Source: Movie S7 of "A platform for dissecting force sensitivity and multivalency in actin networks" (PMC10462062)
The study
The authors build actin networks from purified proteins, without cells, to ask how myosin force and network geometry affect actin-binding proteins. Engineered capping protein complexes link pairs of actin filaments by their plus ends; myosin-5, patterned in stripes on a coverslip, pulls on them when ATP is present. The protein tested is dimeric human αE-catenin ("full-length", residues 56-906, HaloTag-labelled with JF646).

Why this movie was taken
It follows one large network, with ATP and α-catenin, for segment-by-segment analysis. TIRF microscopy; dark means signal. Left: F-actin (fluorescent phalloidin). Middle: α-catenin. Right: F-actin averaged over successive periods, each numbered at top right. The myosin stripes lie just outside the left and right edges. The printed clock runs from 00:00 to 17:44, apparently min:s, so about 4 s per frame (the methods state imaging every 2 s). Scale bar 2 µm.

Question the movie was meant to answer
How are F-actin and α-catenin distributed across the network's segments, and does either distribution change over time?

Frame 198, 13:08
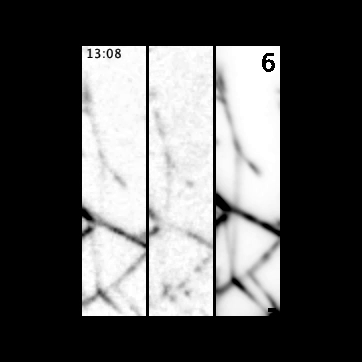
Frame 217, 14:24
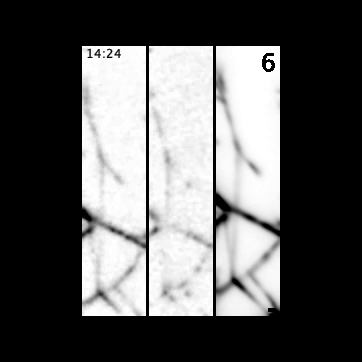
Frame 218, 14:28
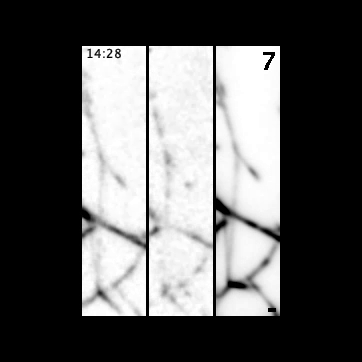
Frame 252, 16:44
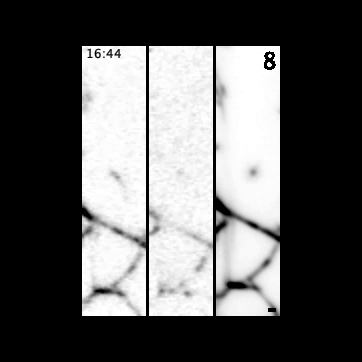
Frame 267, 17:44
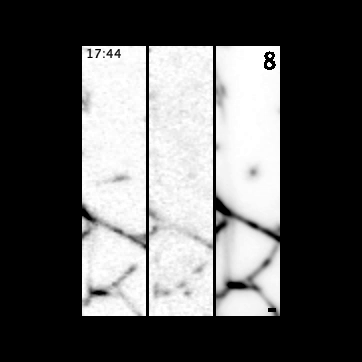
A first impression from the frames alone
Α-Catenin appears to leave the upper half of the strand before that strand fails there. Seen: at 14:28 and 14:40 α-catenin still forms a patch high on the upper strand. In the 15:12 and 15:40 frames only the lower half is clearly labelled, although F-actin remains traceable along the length. At 16:00 only the lower half is labelled, and by 16:04 the strand has gone, apparently giving way at its upper part. The notes read the 16:00 half-labelling as recoil caught between channel exposures, but depletion of the upper half seems to precede it by tens of seconds. Inference: local loss of a dimeric actin crosslinker could weaken the strand, or falling load or filament loss could reduce binding first. Signals are weak, the upper F-actin is also dim and blurred, and this is a single event.

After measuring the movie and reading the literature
Α-Catenin stays on strand until it breaks
In one movie, a protein that seemed to leave the upper half of a pulled actin strand well before it broke was only briefly dim, and was back at its usual level in the last picture of the intact strand.

The proposal was that dimeric α-catenin leaves the upper half of the strand tens of seconds before the strand gives way there. This is one failure of one strand; load was not measured and no matched movie without the crosslinker exists, so cause cannot be tested. What can be tested, a sustained loss before the break, comes out against the proposal.

The two stills that suggested it, 15:12 and 15:40, are dim in the upper half. With 15:08 they are the lowest of the last 23 intact frames. Between them the patch returns to 18-32 display units and afterwards to 20-30; the last intact frame, 15:56, reads 30.3. This meets the first reader's own refutation test. In the last 12 intact frames, 12 of 12 are at least half the earlier mean and 8 of 12 at least three quarters. There is no trend in upper α-catenin or its ratios, while an imposed 30% loss is detected.

At 16:00 F-actin shows the whole strand but α-catenin only a displaced lower piece, as expected if it broke between exposures (order inferred). In the next frames in which the upper stump is visible, 16:08-16:16, its box holds 8,104-13,522 units of α-catenin, against 8,083 on average before the break. That supports retention, but readings swing from 391 to 13,522 within seconds and recoil may bring in signal from outside the box.

Some measurements lean the other way. Three of the four marked upper dips in 150 frames fall in the last 13, and F-actin did not dip with them. Against a local cause, flicker grows in the lower half as well. Rows 76-90 show a nominal decline (p=0.037, one of four regions) and the adjoining gap a weaker one, while rows 60-75 rise. In Movie S6 the ratio fell before 7 of 9 abrupt F-actin losses, mostly slightly, but these mix breaks with sideways moves. I do not think these outweigh the recovery; they leave a small chance of brief or local unbinding.

The passages I read in the source paper do not report such a loss. Fig. 3C shows this strand's ratio near its maximum in the state ending with the break, averaged over the whole segment; Figs 2, 4, 5 and S6-S8 do not address it. The nearest work, PMC7588232, found the ratio of the α-catenin actin-binding domain to actin higher just before rupture.

Conclusion: the sustained depletion is not real. Most likely it came from sparse sampling of a flickering signal; the source of the flicker is untested.

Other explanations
A. Sustained upper-half loss that weakens the strand, about 2%. For: three dim frames, 228, 229, 236. Against: recovery, no trend, an imposed 30% loss would be detected. The causal part was not testable: one failure, no matched condition without dimeric α-catenin among the movies.
B. Falling load or filament number lowering binding first, about 2%. Load was not measured. Against: upper α-catenin/F-actin flat, 0.88 to 0.84.
C. Real but reversible brief unbinding becoming more frequent near failure, about 2%. For: dips cluster late and F-actin does not follow. Against: flicker grows in the lower half too; three frames in one strand.
D. Small local decline confined to rows 76-99, about 4%. For: ratios 1.33 to 1.00 and 0.39 to 0.20. Against: p=0.037 and 0.11 uncorrected; rows 60-75 move the other way.
E. Bleaching: fits the slow fading of both halves, not a half-specific loss.

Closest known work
Nearest: PMC7588232 (opened). Same question, α-catenin/actin ratio just before breakage; the ratio was higher in the last five frames before rupture than in the five before (N=7, p=0.0156). Differs: isolated actin-binding domain, optically trapped tethers, measured force; it notes unstable focus. PMC10462062 (opened): same strand, ratio by state, rising through state 7. PMC13233326 (opened): myosin force remodels F-actin recognised by α-catenin; no loss before rupture in the passages read. Two further searches showed no title or opening describing crosslinker loss before strand failure. Nothing is left as new.

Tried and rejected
The first path trace failed and was fixed. Four strand windows, F-actin and lower-half normalisation, rank tests, bootstrap, imposed-loss controls, path-free integrated signal, dip search over 150 frames and flicker by block. Near-identical frames: none by differencing. I first read the stump as conserved signal; its frame-to-frame variability makes that supporting only. The Movie S6 search was too mixed to be a replicate.

